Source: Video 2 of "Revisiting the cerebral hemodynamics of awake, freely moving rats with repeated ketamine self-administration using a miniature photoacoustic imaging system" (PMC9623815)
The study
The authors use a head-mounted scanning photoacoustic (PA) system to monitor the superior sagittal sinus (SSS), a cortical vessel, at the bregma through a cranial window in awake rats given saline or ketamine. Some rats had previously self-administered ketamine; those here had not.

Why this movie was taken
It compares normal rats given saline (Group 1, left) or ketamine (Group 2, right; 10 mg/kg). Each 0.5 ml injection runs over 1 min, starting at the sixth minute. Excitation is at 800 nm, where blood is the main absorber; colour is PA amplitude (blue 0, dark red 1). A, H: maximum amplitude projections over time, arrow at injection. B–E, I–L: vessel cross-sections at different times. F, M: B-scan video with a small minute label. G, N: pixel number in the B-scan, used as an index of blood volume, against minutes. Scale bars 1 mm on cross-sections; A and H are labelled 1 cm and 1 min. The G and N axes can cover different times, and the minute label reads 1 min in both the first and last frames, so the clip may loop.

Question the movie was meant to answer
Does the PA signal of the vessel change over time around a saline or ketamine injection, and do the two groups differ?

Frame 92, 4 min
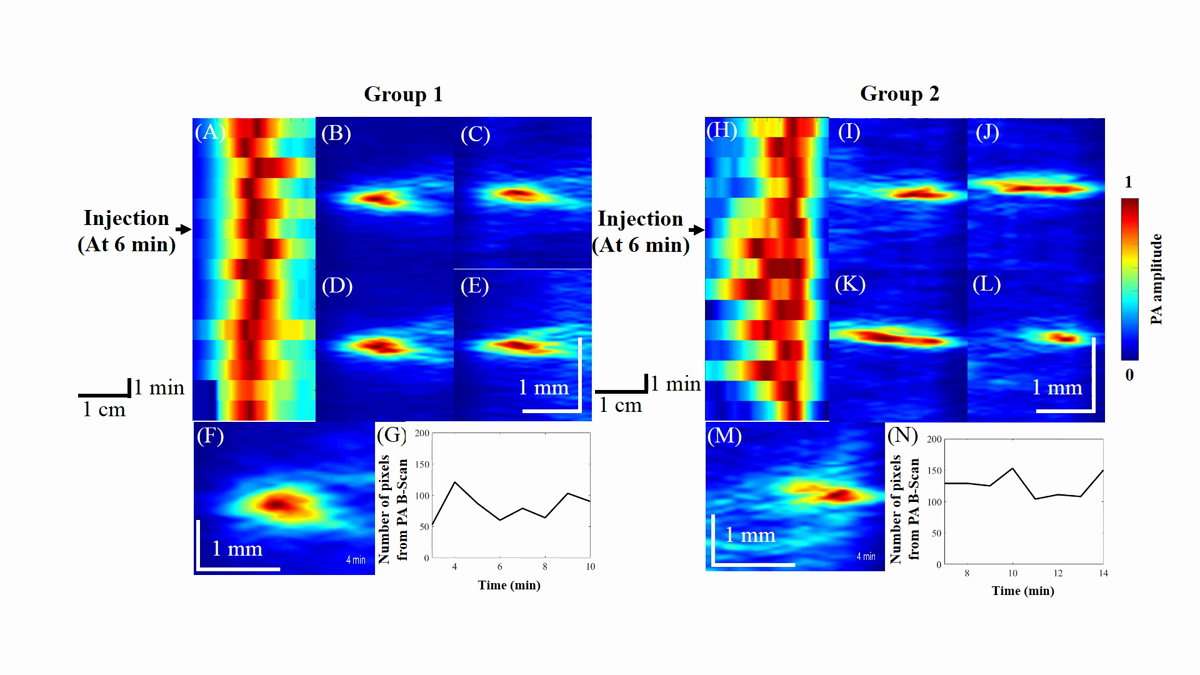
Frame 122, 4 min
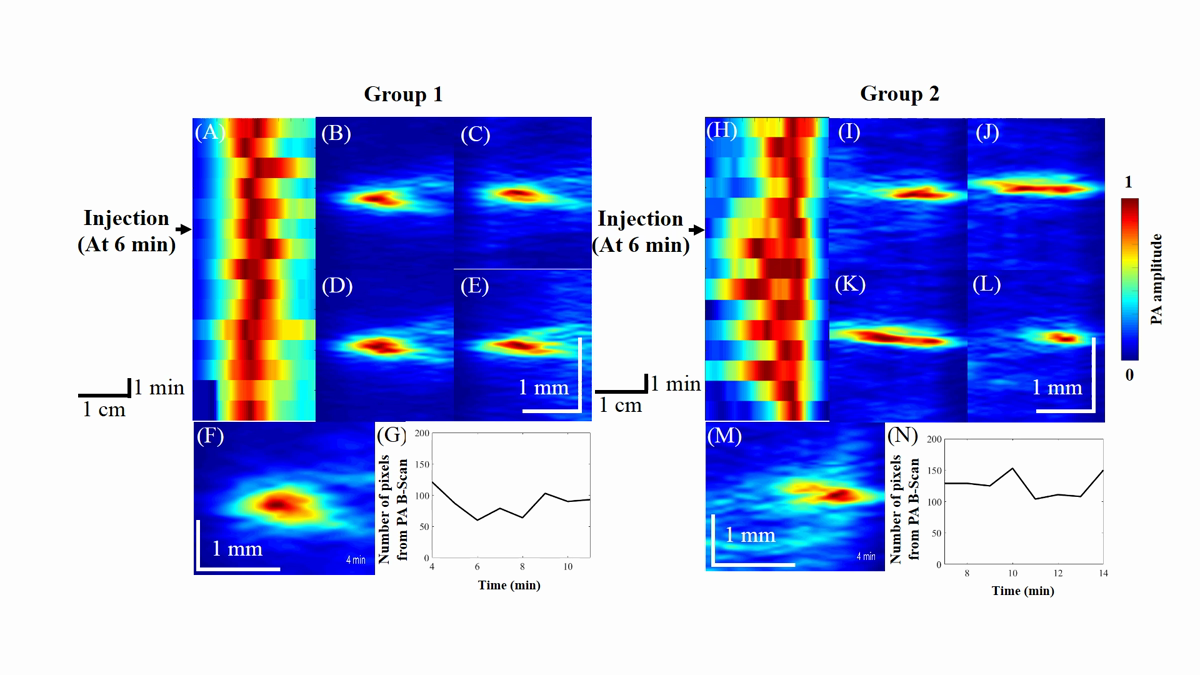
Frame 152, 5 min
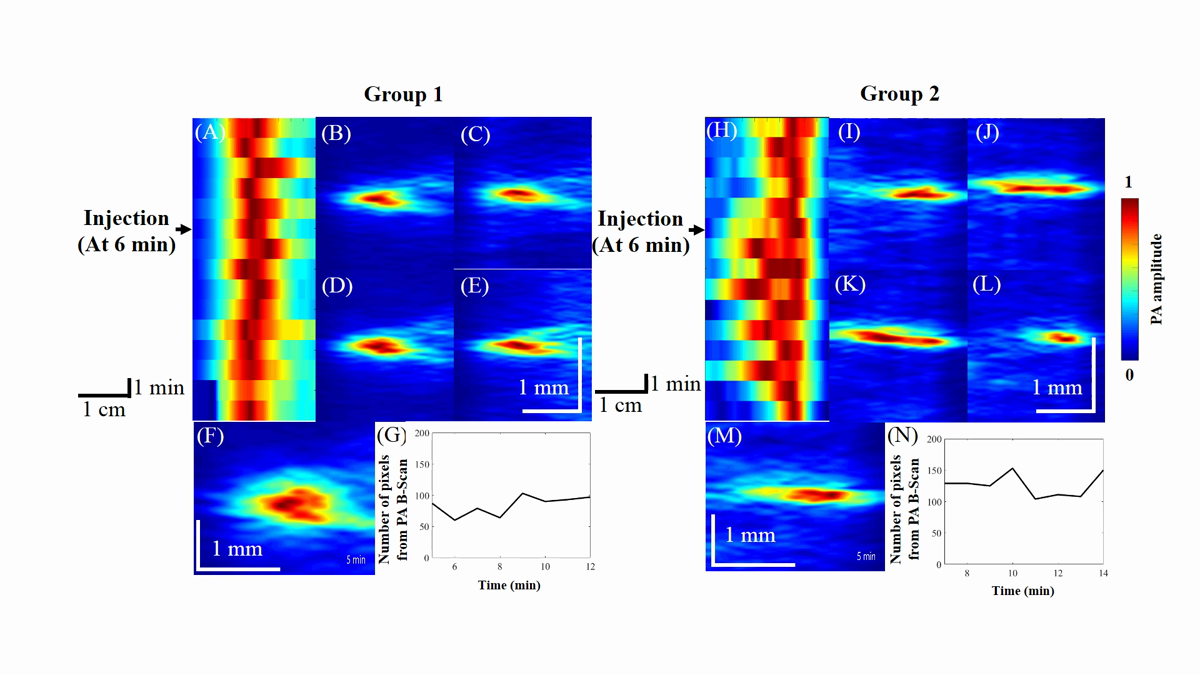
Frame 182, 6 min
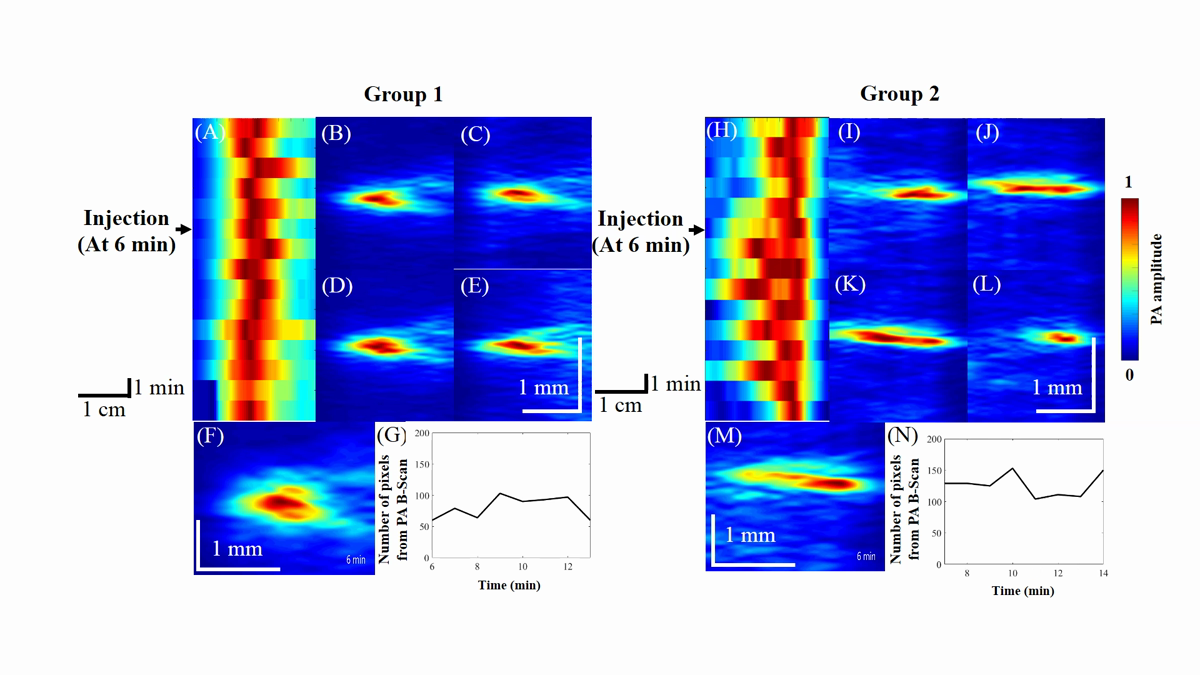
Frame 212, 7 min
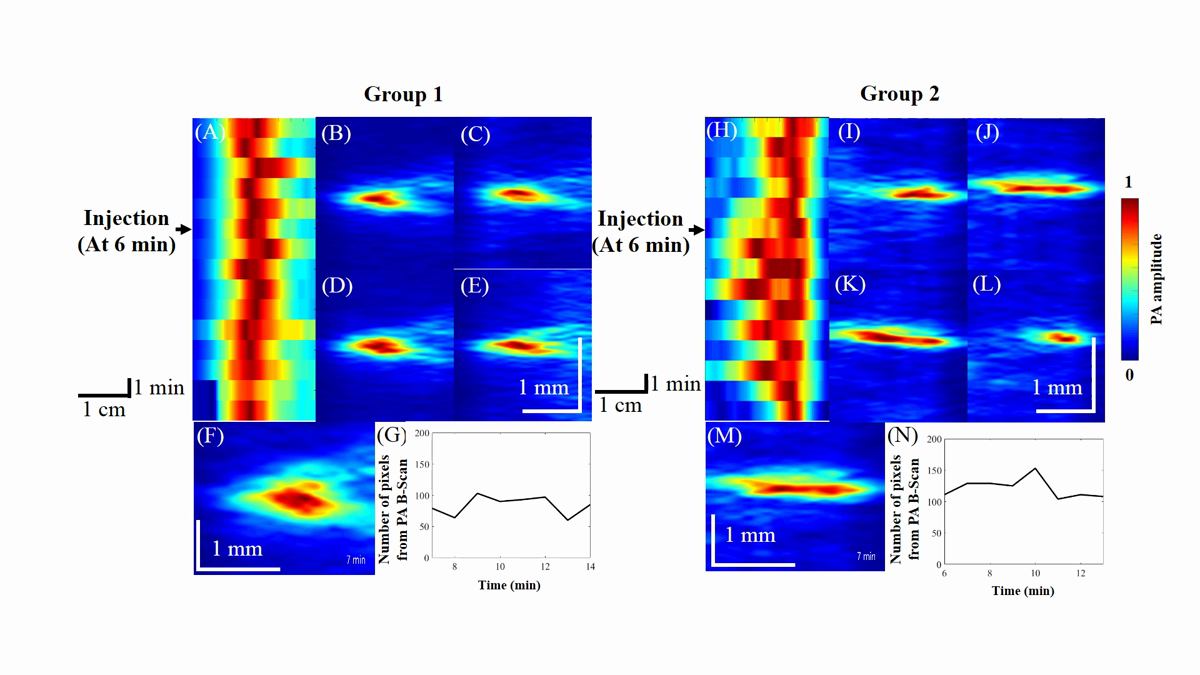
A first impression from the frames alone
The repeated saline scans support a one-minute offset between scan labels and the index plot. Seen: the saline scan labelled 14 looks the same as the label-4 scan, and label 15 looks the same as label 6. The saline index runs from 0 to 14 (15 points), while the scans are labelled 1 to 15. If plot minute equals label minus one, labels 4 and 14 take counts of about 52 and 60, and labels 6 and 15 about 87 and 85. Matched times would instead give label 4 about 121 and label 14 about 85. The offset also pairs the compact label-4 core with a low count and the broader label-5 core with the peak. This revises my notes that said the repeats could not test timing. Inference: the apparent failure of the index to follow vessel size may be partly a timing error, and the injection may fall at plot minute 5. Weak points: 52 and 60 are not identical, label 7 fits poorly, and the summary map has a separate row 14, so the real counts may come from scans that are not shown.

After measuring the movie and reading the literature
Two saline scans are copies; proposed offset unsupported
In the saline rat's movie the scans labelled 14 and 15 minutes are the same pictures as those labelled 4 and 6, so they cannot date the accompanying blood-volume graph, and recounting bright pixels in every displayed scan does not support the suggested one-minute offset.

The decisive test, raw scan timestamps with the authors' counting rule, cannot be run from these files. The available test, recounting the displayed scans, came out against the proposed offset.

The movie pairs minute-by-minute cross-sections of the sagittal sinus with a graph of pixel number, an index of blood volume. The first reader saw that two late saline scans resemble two early ones and inferred that the graph runs one minute behind the labels.

The repeats are real: 2 of 15 saline labels. Labels 14 and 4, and 15 and 6, differ by less than one grey level; every other saline pair differs by at least 12. None of the other three rats shows a copy. These are the same pictures, not a vessel returning to an earlier state.

That weakens the timing argument. Panel A has one row per minute, and its rows follow the labels at zero lag (12 of 13 uncopied saline labels, 12 of 15 ketamine labels). Its saline rows 14 and 15 are different scans, with a missing edge. Other scans for those minutes therefore existed. Why copies were shown is untested; accident and tidying are both possible. The late index points probably come from the unseen scans, making equal counts at 4/14 and 6/15 uninformative. About 1% of random pairings agree as well.

Recounting bright pixels in the saline rat gives r=0.24 at the proposed lag, 0.33 at the opposite lag and -0.25 at zero, with p=0.51 for the best. Some measurements lean the reader's way: the proposed lag is the best one at the two lowest thresholds (0.36, 0.34), map row 14 is narrow at two of three thresholds, and Group 3 gives 0.48 with connected regions. None survives correction or repeats consistently.

The recount can find a match. In the ketamine rat it follows the index with r=0.80 over nine points, but at plot minute = label plus one, the opposite direction (p=0.03 over five lags). Leaving out any point keeps r at 0.68 or more. Connected regions weaken it to p=0.08, and Video 3 does not clearly share it. It is a lead from one rat.

The proposal was reasonable: the saline axis starts at 0, labels at 1, and Fig. 2c draws infusion from 5 to 6. But Video 3's graphs start at 1 and 4. Methods name an ROI without a threshold, so the saline index may not be recoverable from display images; that is inference.

The paper text read mentions neither copies nor offset. Conclusion: a confirmed display artefact in one rat's video and an unsupported timing inference. Nothing here tests the published group statistics or drug effect; labels 14 and 15 of this saline video should not be used as late time points.

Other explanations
1. Plot minute = label minus 1 (first reader): evidence as above; 8%.
2. Plot minute = label plus 1: for, ketamine r=0.80 and Groups 1+2 combined best-of-lags p=0.013-0.045; against, saline only 0.33, Group 3 -0.22, connected-region p=0.08, and p=0.12-0.38 for three groups and 0.045-0.19 for four. About 30% for the ketamine panel alone, 10% as a rule for both rats.
3. Zero lag: saline r=-0.25, ketamine -0.23; 5%.
4. Saline index not recoverable from the displayed pictures (hand-drawn ROI, another threshold, other raw scans): for, no lag fits and Methods give an ROI but no threshold; against, the ketamine display does seem to carry its index. About 70%; untested.
5. Scans 14/15 independently alike: effectively excluded; the closest independent pair in any of four rats is 11.3 grey levels, and panel A shows other rows.
6. Sliding graph window as a clock: excluded; saline graph repeats every 232 frames or so, labels every 457.

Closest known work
Nearest opened: PMC8615926 (passages), same laboratory and device and same layout of B-scan video beside a pixel-count graph over 16 min; the passages read mention no copies or lag, and its movie was not checked. PMC9623815 (opened), the source; silent on both. PMC12505991 (opened in part): duplicated images are a known kind of figure-assembly problem, most often unintentional placeholder use; same kind, different material. PMC11076611 and PMC10758391 appeared in a check, not opened. What is left as new is only that this particular video contains two copied minutes.

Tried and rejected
Lag -1 from two matching pairs: not supported by full recounts. Removing the copies: no rescue. Connected regions: saline lag -1 r 0.17-0.29, none significant. Panel-A row widths, including the real rows 14 and 15: lag -1 0.19-0.31, lag +1 0.30-0.50. Row-by-row check of real rows 14 and 15: mixed. Stills B-E as a source of the missing scans: none is. Pooling groups: only +1 stands out, and not robustly. Failed scripts: checks, and digitising in a check.

